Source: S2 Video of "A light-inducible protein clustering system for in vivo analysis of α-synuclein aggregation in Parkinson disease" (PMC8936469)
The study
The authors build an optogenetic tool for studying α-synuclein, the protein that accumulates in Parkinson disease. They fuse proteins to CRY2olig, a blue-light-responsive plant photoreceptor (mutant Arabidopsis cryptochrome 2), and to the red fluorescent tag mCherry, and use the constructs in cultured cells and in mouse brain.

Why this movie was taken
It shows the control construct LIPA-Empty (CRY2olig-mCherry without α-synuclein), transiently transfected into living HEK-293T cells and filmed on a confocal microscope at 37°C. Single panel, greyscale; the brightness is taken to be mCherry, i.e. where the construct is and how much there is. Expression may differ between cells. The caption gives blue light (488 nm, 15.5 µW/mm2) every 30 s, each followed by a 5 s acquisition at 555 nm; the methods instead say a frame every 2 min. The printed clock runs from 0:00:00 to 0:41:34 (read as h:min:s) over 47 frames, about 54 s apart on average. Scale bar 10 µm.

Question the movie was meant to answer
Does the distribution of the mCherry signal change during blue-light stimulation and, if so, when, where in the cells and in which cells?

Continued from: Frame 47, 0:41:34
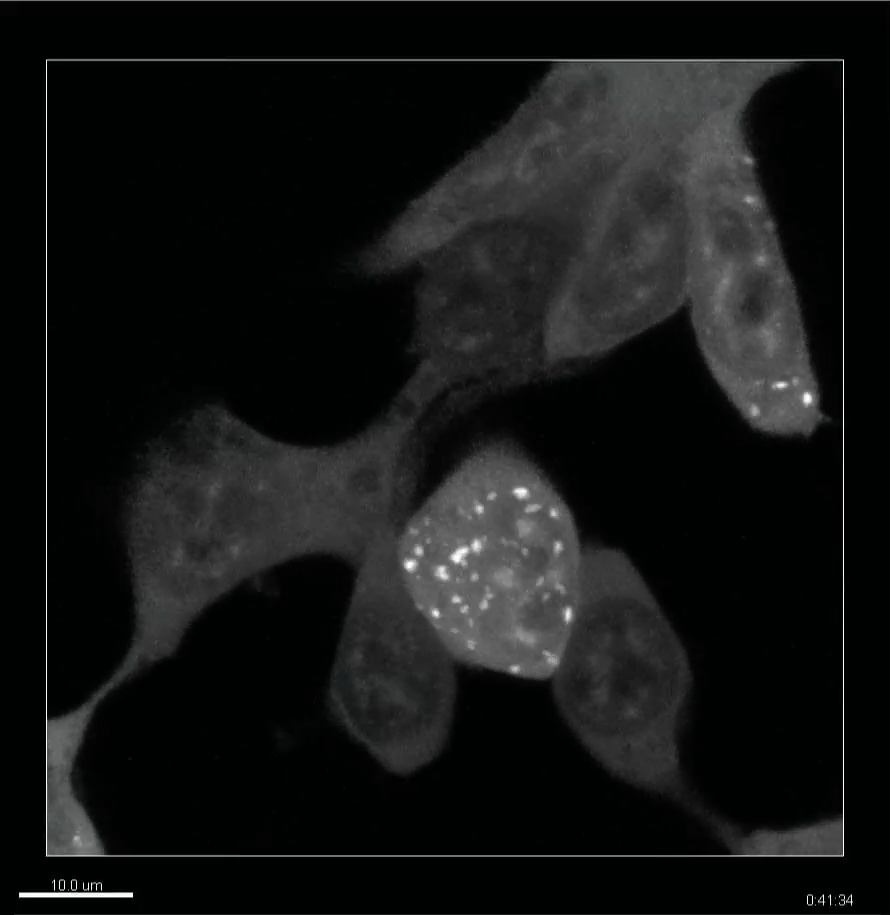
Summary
CRY2olig-mCherry self-associates when blue light excites its flavin, as known from other work, so this α-synuclein-free control shows what the photoreceptor does alone. At 0:00:00 the protein is mostly diffuse in cytoplasm and nuclei, with a few pre-existing puncta. By 0:01:48 foci have formed in essentially every clearly visible nucleus; existing protein has condensed, since this is too fast for new synthesis. These foci, probably at nuclear speckles, persist and rearrange through about 0:16, with little cytoplasmic change.

A slower phase follows. From 0:18:04 the brightest cell forms cytoplasmic puncta, which grow brighter and more numerous to 0:32:31, then gain protein without multiplying much and gather into coarser bodies by 0:41:34. The right-hand cell, next in expression, follows more weakly, mainly in its tail and along its edge. Dimmer cells keep their nuclear foci and mostly smooth cytoplasm. Only a few per cent of the brightest cell's signal ends up in cytoplasmic bodies. Several cells also retract processes, through motility or possibly stress.

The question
Yes, the distribution changes, in two stages. Nuclear foci appear between 0:00:00 and 0:01:48 in bright and dim cells alike, and the frame at 0:10:50 shows them clearly. Lasting cytoplasmic puncta appear from 0:18:04 (a faint, brief pair precedes them at 0:14:27), chiefly in the brightest cell, then in the right-hand one, with a punctum or two in the fairly bright lower-left cell from 0:30:43; 0:21:41, 0:32:31 and 0:41:34 show this progression.

The movie answers when, where and in which cells fairly clearly, but cause only partly. Each image is shown twice, without and then with the light cue, so there are 24 distinct images, one every 1 min 48 s, and only one before the response. There is no dark control and a single optical plane. The early timing strongly suggests a light response; the late bodies could be CRY2olig clusters, vesicles that captured the protein, or both.

The companion movies show what α-synuclein adds. With full-length α-synuclein, bright bodies lie outside the nuclei by the first new image, at 0:02:49. With the ΔNAC version, faint nuclear foci form by 0:01:53 and the cytoplasm stays smooth to 0:41:34. Fast nuclear foci therefore do not need α-synuclein aggregation, whereas early cytoplasmic bodies appear only with the full-length protein.

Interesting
First, nuclei respond about 16 minutes before cytoplasm, even where nuclear mCherry is dimmer. In HeLa cells CRY2olig gathers at nuclear speckles (PMC5482817), so speckles may seed the foci here too. I am confident of the order, and moderately so of the cause. Co-imaging a speckle marker such as SC35, or adding a nuclear export signal, would test it.

Second, the nuclear foci outlast the growth of cytoplasmic bodies. They look fainter with time, but foci and nucleoplasm dim together and their contrast is kept, in dim cells and in the brightest one. This argues against nuclear foci dissolving to feed the cytoplasmic bodies; bleaching is the simpler explanation. My confidence is moderate, because the section level changes and cells move. Photoconverting the nuclear pool and following it in z-stacks would test transfer.

Third, late bodies form mainly in high expressers and gather into larger ones. This suggests a concentration threshold followed by coalescence, or capture by lysosomes or autophagy. The right-hand cell starts only about 10–25% dimmer than the brightest yet makes far fewer bodies, so the threshold must be steep or another factor matters. I am moderately confident of the expression link, from very few cells. Graded expression, dark controls, photobleaching recovery, and LAMP1 and LC3 markers would separate these.

